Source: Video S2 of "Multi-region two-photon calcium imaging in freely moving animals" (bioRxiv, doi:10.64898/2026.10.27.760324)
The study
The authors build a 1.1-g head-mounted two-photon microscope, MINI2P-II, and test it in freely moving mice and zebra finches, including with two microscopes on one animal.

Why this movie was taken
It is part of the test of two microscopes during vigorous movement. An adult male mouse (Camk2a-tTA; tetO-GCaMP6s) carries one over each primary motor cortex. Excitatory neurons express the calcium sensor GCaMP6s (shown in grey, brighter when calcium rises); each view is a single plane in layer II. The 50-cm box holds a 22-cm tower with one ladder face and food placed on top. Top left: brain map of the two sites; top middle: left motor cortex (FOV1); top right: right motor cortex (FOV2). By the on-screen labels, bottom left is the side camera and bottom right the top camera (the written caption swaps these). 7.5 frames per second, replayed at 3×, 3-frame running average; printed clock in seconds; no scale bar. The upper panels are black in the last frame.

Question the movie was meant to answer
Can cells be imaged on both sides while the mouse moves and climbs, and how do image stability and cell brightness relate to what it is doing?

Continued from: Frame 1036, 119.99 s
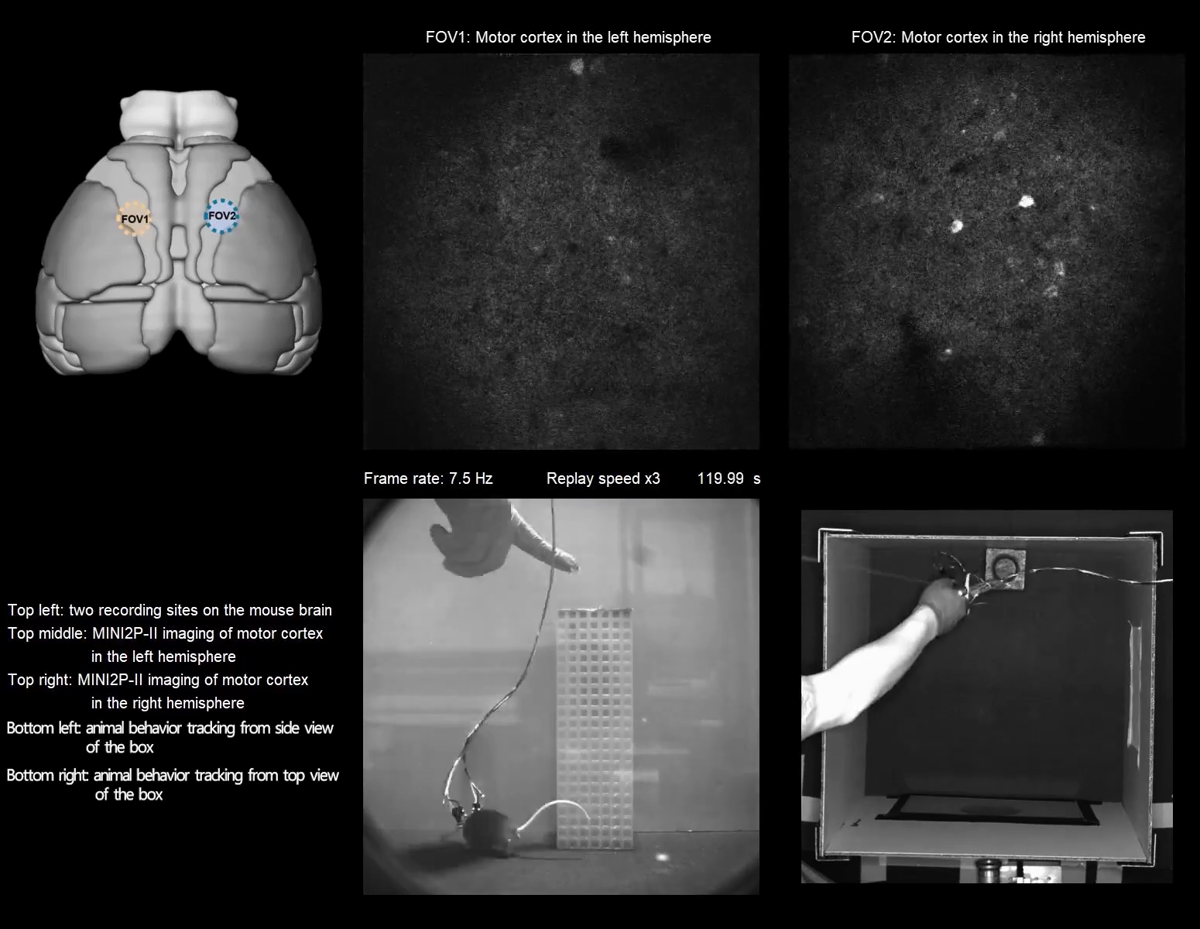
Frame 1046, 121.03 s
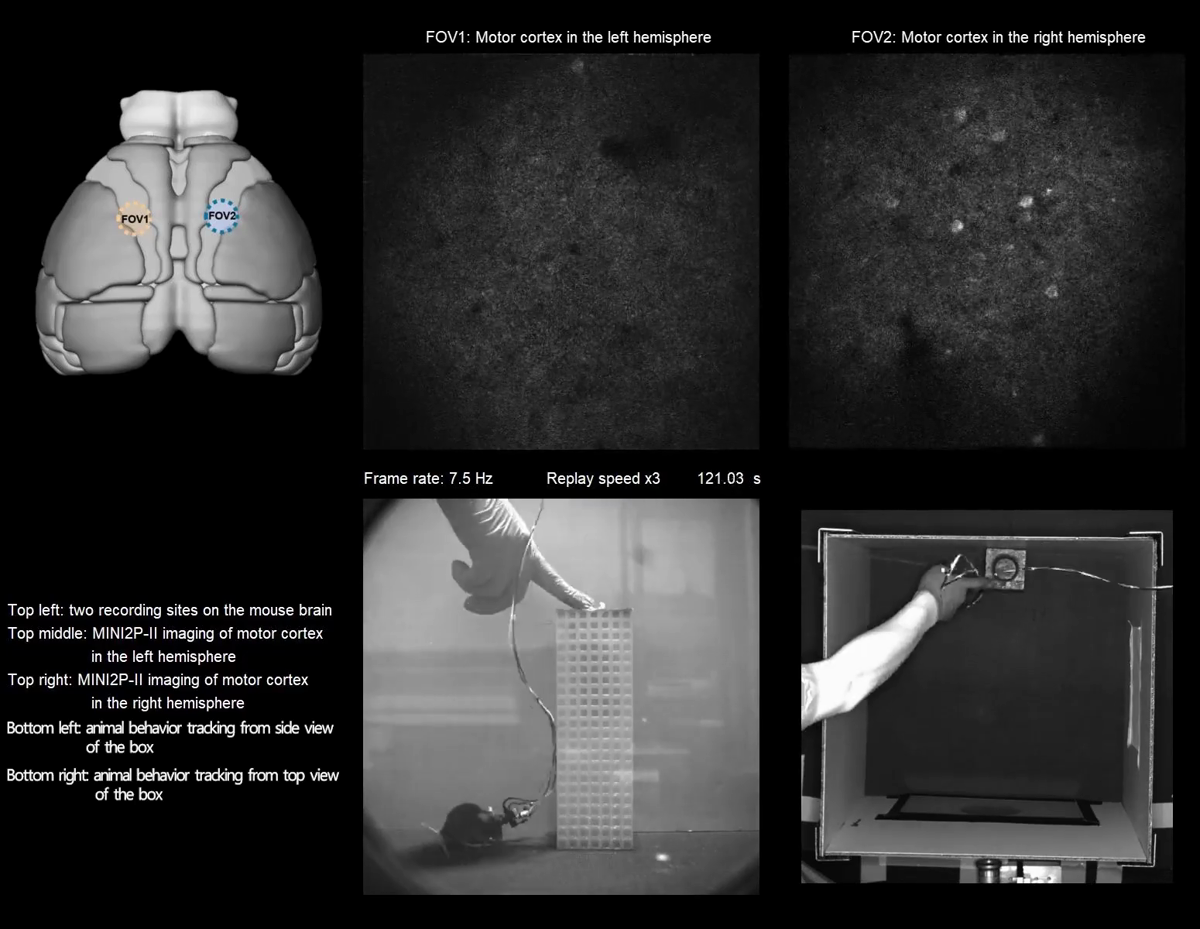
The right motor cortex hands activity from one small ensemble to another as the mouse reverses direction, while the left falls almost silent. Two anterior right somata brighten by 120.51 s, as the mouse swings round, and stay moderately bright at 121.03 s, when its lowered head faces the tower; a neuron on the medial side also becomes clearer. Meanwhile the two leading central cells fade, one of the lateral pair dims and the posterior spot nearly disappears. That fading suits GCaMP6s decay after bursts that have ended, so the earlier glow was probably largely carry-over. The last anterior left neuron is now only faint.

Turning demands asymmetric neck and limb movements, which could recruit the new cells, but one turn cannot show tuning. The hand now touches the tower top, probably to replace food, so sight, sound or expectation of reward may also contribute. Opposite changes among right-sided cells argue against uniform dimming, and the vessel shadows stay put through this fast turn, though a slight focus shift remains possible.

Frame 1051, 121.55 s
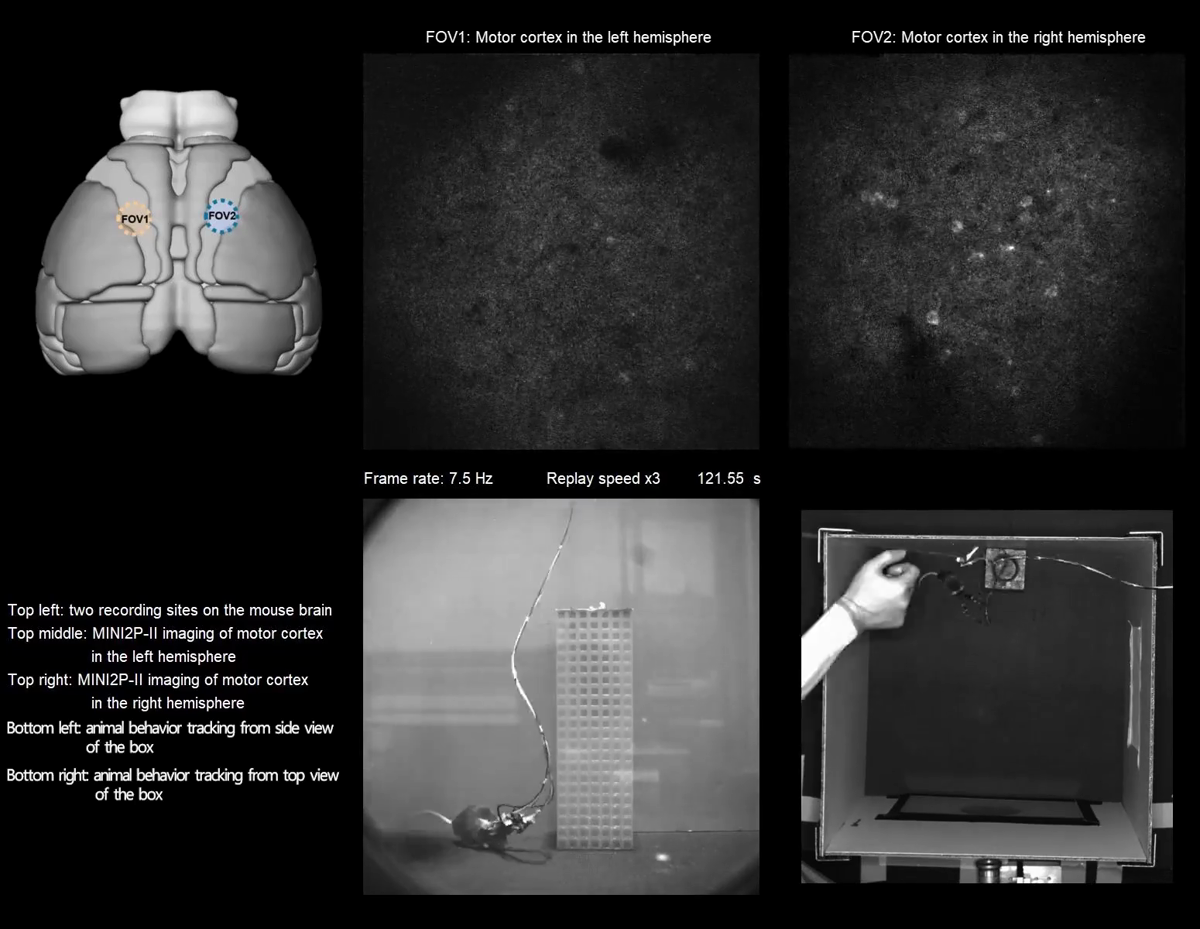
The right motor cortex changes ensembles again as the mouse steps toward the tower, still on the floor. A soma at the edge of the posterior vessel shadow and a small spot near the field centre brighten, and several medial neighbours join the neuron that was already visible there. These cells probably fired bursts within the last half second. The two anterior somata recruited during the turn fade almost to background, and the two leading central cells dim further. Their activity was therefore brief and closer to the turn than to the approach, although one sequence cannot show tuning.

The left cortex stays nearly silent, with only a few faint somata.

The withdrawing hand leaves pale morsels on the tower top, supporting the guess that food was replaced. Stepping, sensory input and reward expectation remain possible drives. The anterior fading is quick for GCaMP6s, so a slight focus shift may add to it, but opposite changes among cells and steady vessel shadows argue against a whole-field artefact.

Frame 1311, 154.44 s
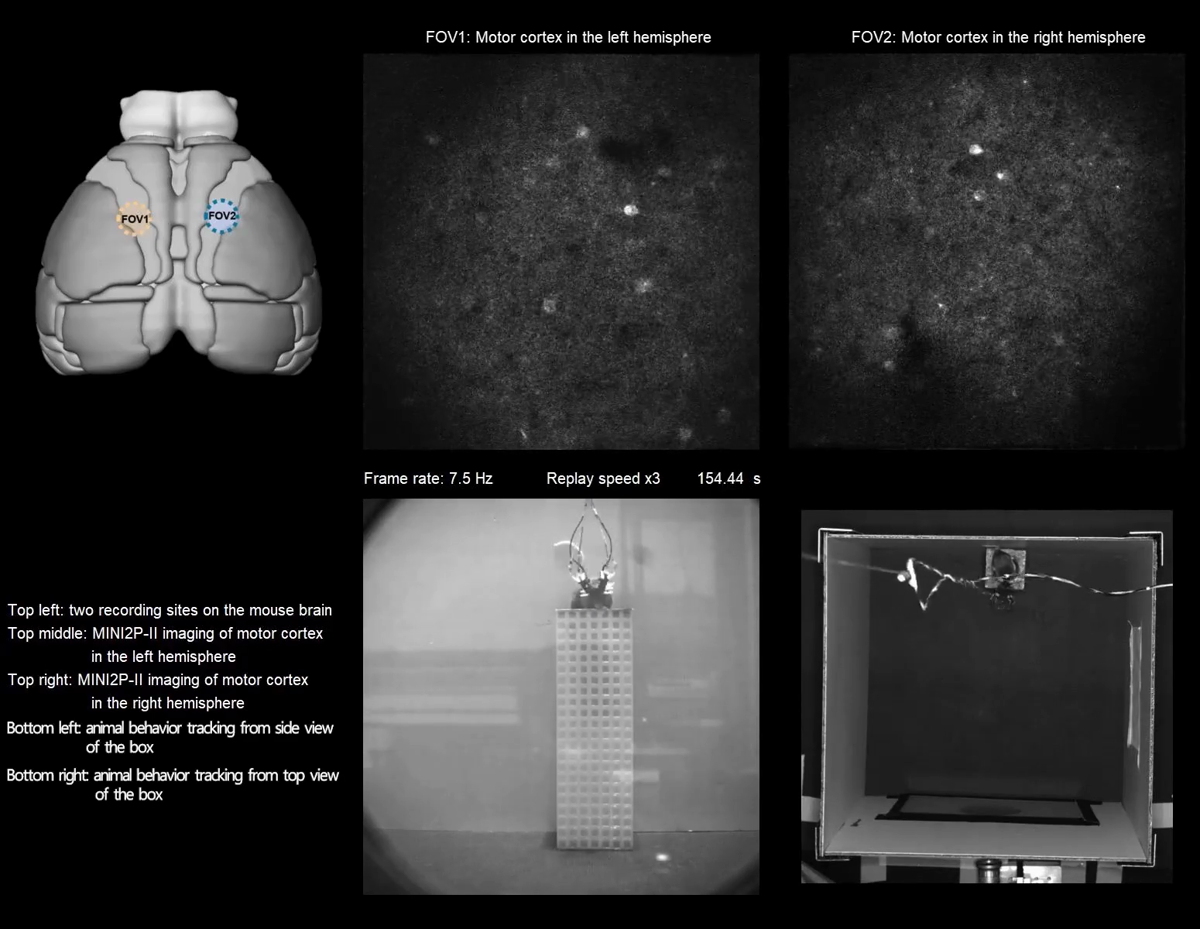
The mouse makes a second climb, and right motor cortex again recruits a broad set of neurons while left cortex is sparser. Both sides are quiet at 126-127 s, with the mouse at the foot of the tower, so being near the ladder is not enough to drive them. Right cortex lights up at about 128 s as the mouse rears up against the ladder, and stays broadly active until it reaches the top near 137 s; at 132 s, high on the ladder, many right somata are bright against one very bright left neuron and a few dimmer ones.

Many of these right cells are the same as before: about 35 of the 58 neurons counted as bright in this climb were also bright in the first, where independent sampling would give about 19. The central right neuron of the first climb is bright again from 132 to 138 s, having stayed dark while the mouse crouched on top. Part of the ensemble is therefore repeatable, probably tied to alternating grip and body-weight support, although arousal or expectation of food recurs too.

On top, the balance shifts: by 138 s a small left group stands out. One of these neurons dims by 143.5 s, brightens at 149 s and is faint now, consistent with separate bursts during crouching, probably while eating. On the right, the neuron leading at 149 s has dimmed while two close neighbours brighten, and new left neurons have taken over.

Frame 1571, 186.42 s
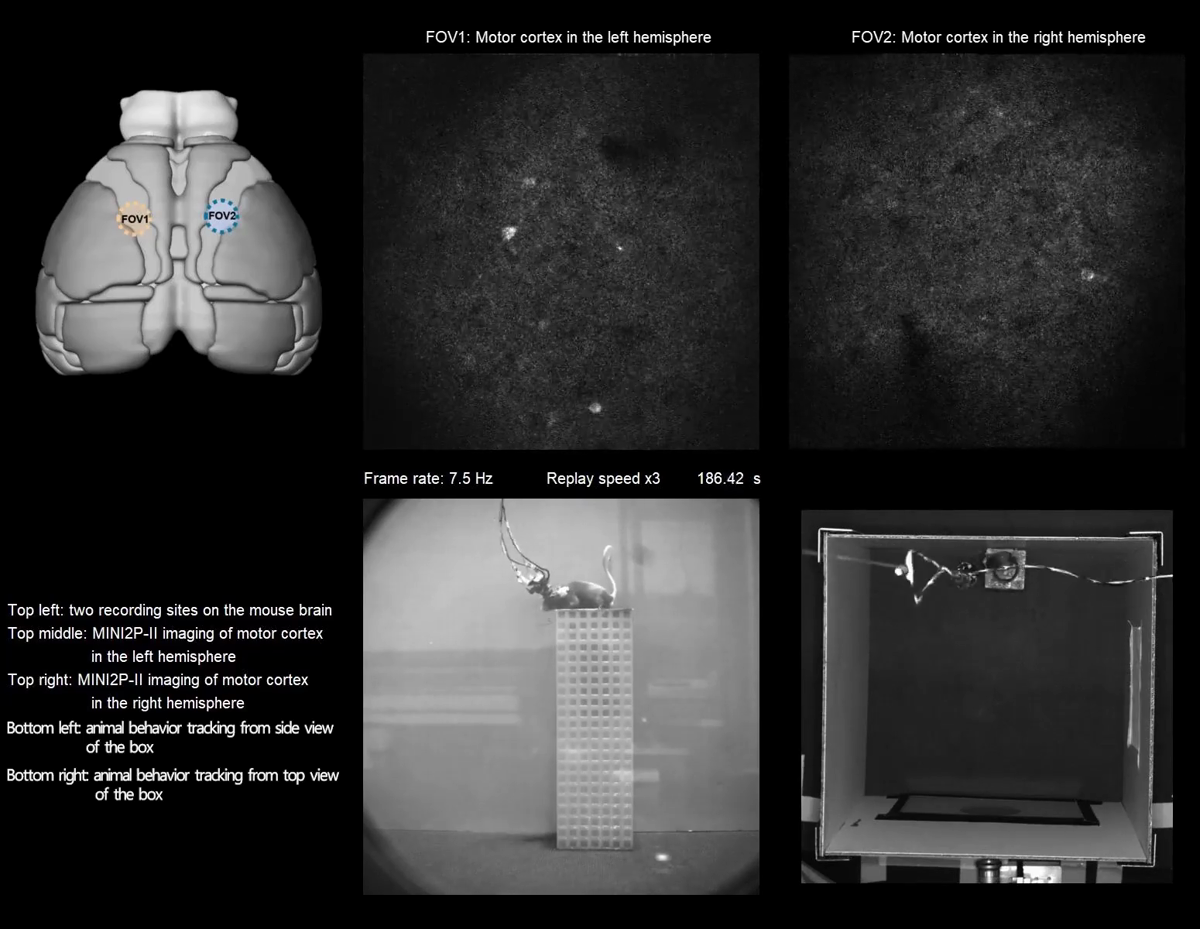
The motor cortices revisit neurons seen earlier while the mouse crouches on the tower, then become sparse and switch to other familiar cells as it stretches out. The left neuron leading at 154.44 s is mostly dim from 159 to 170 s and bright again at 176 s. Another left neuron, more posterior, is bright at 170 s, faint at 176 s and bright at 181 s. On the right, nearly silent at 159 s, one central soma is bright at 165 and 176 s but not at 170 s. These gaps outlast GCaMP6s decay, so the cells probably fired separate bursts. The anterior right neuron and the very bright left neuron of the first stay on top also return, at about 165-169 and 172-176 s on the right and in three runs between 155 and 175 s on the left, perhaps with food handling or the crouched posture.

Now the head is well beyond the tower edge and the tail is raised, probably for balance. Only one bright and a few weaker left cells remain, against a single right soma. The bright left cell is the one that fired during the leans from about 82 to 110 s, and the medial right neuron of those leans was bright again at about 184-186 s as this stretch began. The same cells returning in the same posture supports a link to leaning or searching over an edge, though the cause, whether balance, neck extension or limb load, is unresolved. The small number of active cells suits a pause with little limb movement.

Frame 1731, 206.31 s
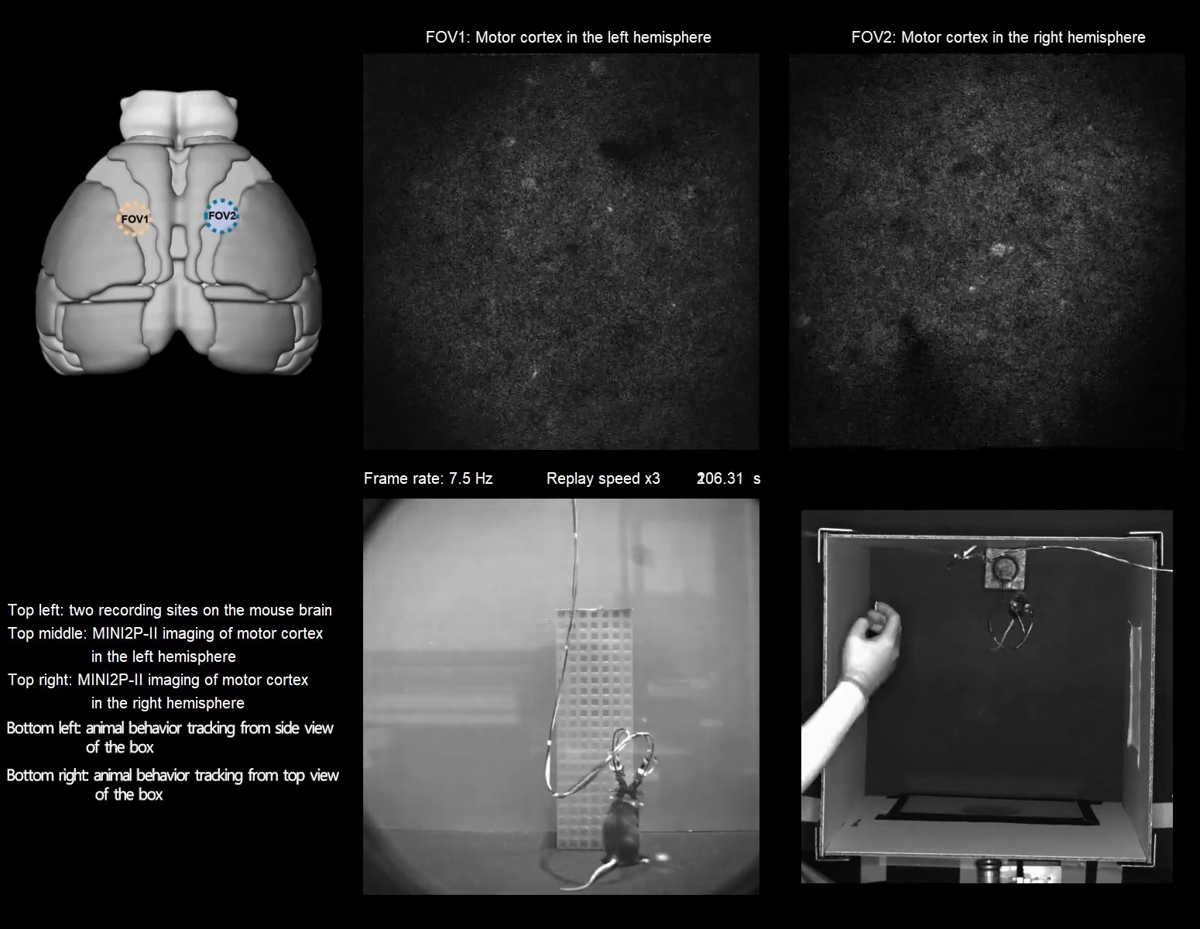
The mouse descends a second time, and right motor cortex again fires a broad burst while the animal is still searching the tower edges. After it turns round on top at 189.93 s, the leading left neuron persists while the right stays sparse. By 192.4 s, as the head dips over the ladder edge, many right somata are bright; they stay bright at 193.31 s, when it has turned back onto the platform, with left cortex nearly quiet. A partly different right set is bright at 196.30 s as the head goes down for the descent, and the mouse is head-down on the ladder by 197.3 s.

The first descent had the same order, burst then tip-over. In reaching mice the membrane potential of motor cortex neurons shifts only about half a second before movement (PMC13089743), so a burst running some four seconds ahead more likely accompanies the edge movements themselves than preparation alone. A right bias in both descents could still reflect unequal limb use or which cells were sampled.

On the floor at 199.81 s one posterior left neuron is very bright and the right is sparse. Right cells reactivate briefly at about 202-203 s as the mouse moves off. Now it has reared up at the ladder with one prominent central right soma and a faint left side, so an upright posture here recruits few cells. The hand has only just entered the box.

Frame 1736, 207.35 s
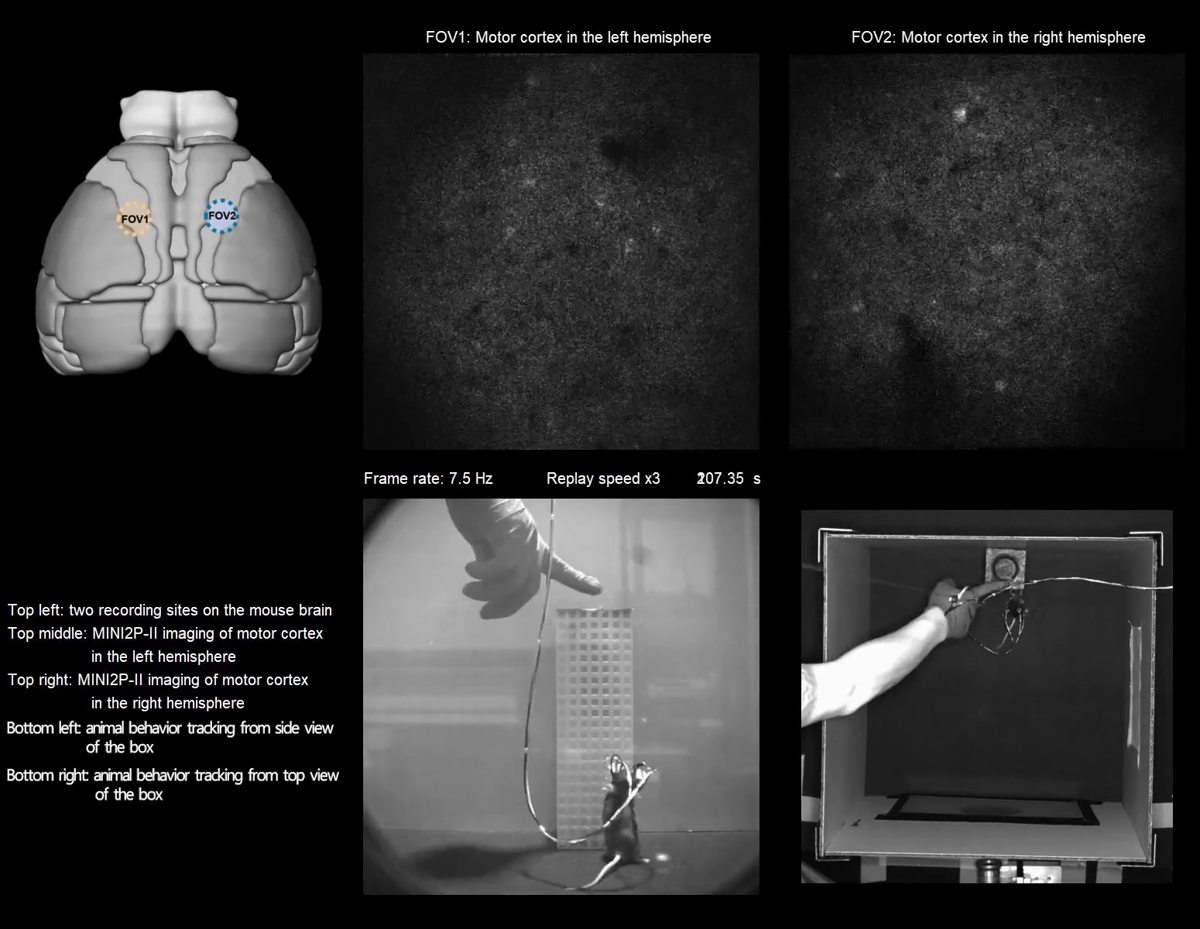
The right motor cortex switches its leading neuron while the mouse holds a rear against the ladder. The prominent central soma is still clear at 206.83 s but near background by 207.35 s, as an anterior soma becomes the brightest cell and a posterior one appears more faintly. The anterior neuron probably fired a burst in that last half second. Left cortex turns over more weakly: its faint anterior cells fade first, then a few dim central ones emerge.

The mouse has been upright since 206.31 s, stretched tall at 206.83 s and slightly lower now, with its hind feet on the floor. The switch therefore happens within one rear and does not require climbing, and standing upright by itself leaves left cortex almost silent. Small shifts in head, neck, trunk or forepaw support could drive it. So could the sight of the hand, now just above the tower top, or expectation of food; the hand is well clear of the body, so touch is unlikely.

The central cell loses about two thirds of its brightness in half a second, fast for GCaMP6s decay. The surrounding dark texture is unchanged and other right cells brighten, so a large focus shift is unlikely, although a slight one could contribute.

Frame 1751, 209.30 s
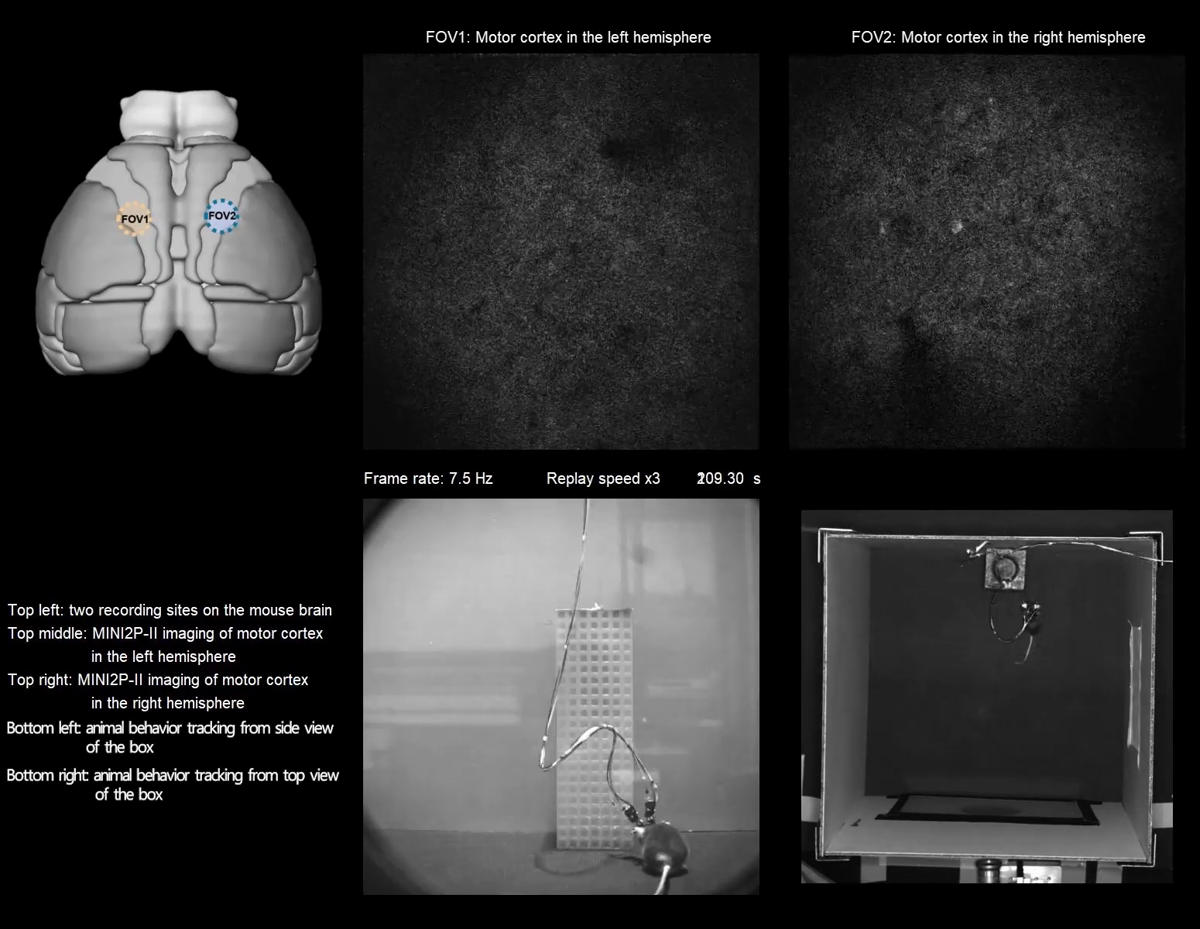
Activity passes from left to right motor cortex as the mouse stretches up once more against the ladder and drops back. By 207.87 s the faint central left neurons of 207.35 s brighten and a neighbour that had been dark becomes the strongest cell, as the mouse stretches to full height. They then fade over about 1.4 s to near silence, consistent with GCaMP6s decay after a brief burst.

On the right, the anterior leader stays bright to 208.39 s and only then fades, while a central soma lights up by 208.39 s, with the mouse now lowered. The central soma is still bright at 208.78 s and is fading at 209.30 s, leaving a weaker medial spot. Because the left burst comes late in a rear that had begun by 206.31 s, it fits the final stretch or the start of the drop better than standing upright as such. Lifting and then lowering the forequarters probably gives the two sides different limb and postural input. The hand touching the tower top and leaving food coincides, so sight or reward expectation could also contribute.

Opposite changes in the two hemispheres and among right cells argue against a shared image artefact.

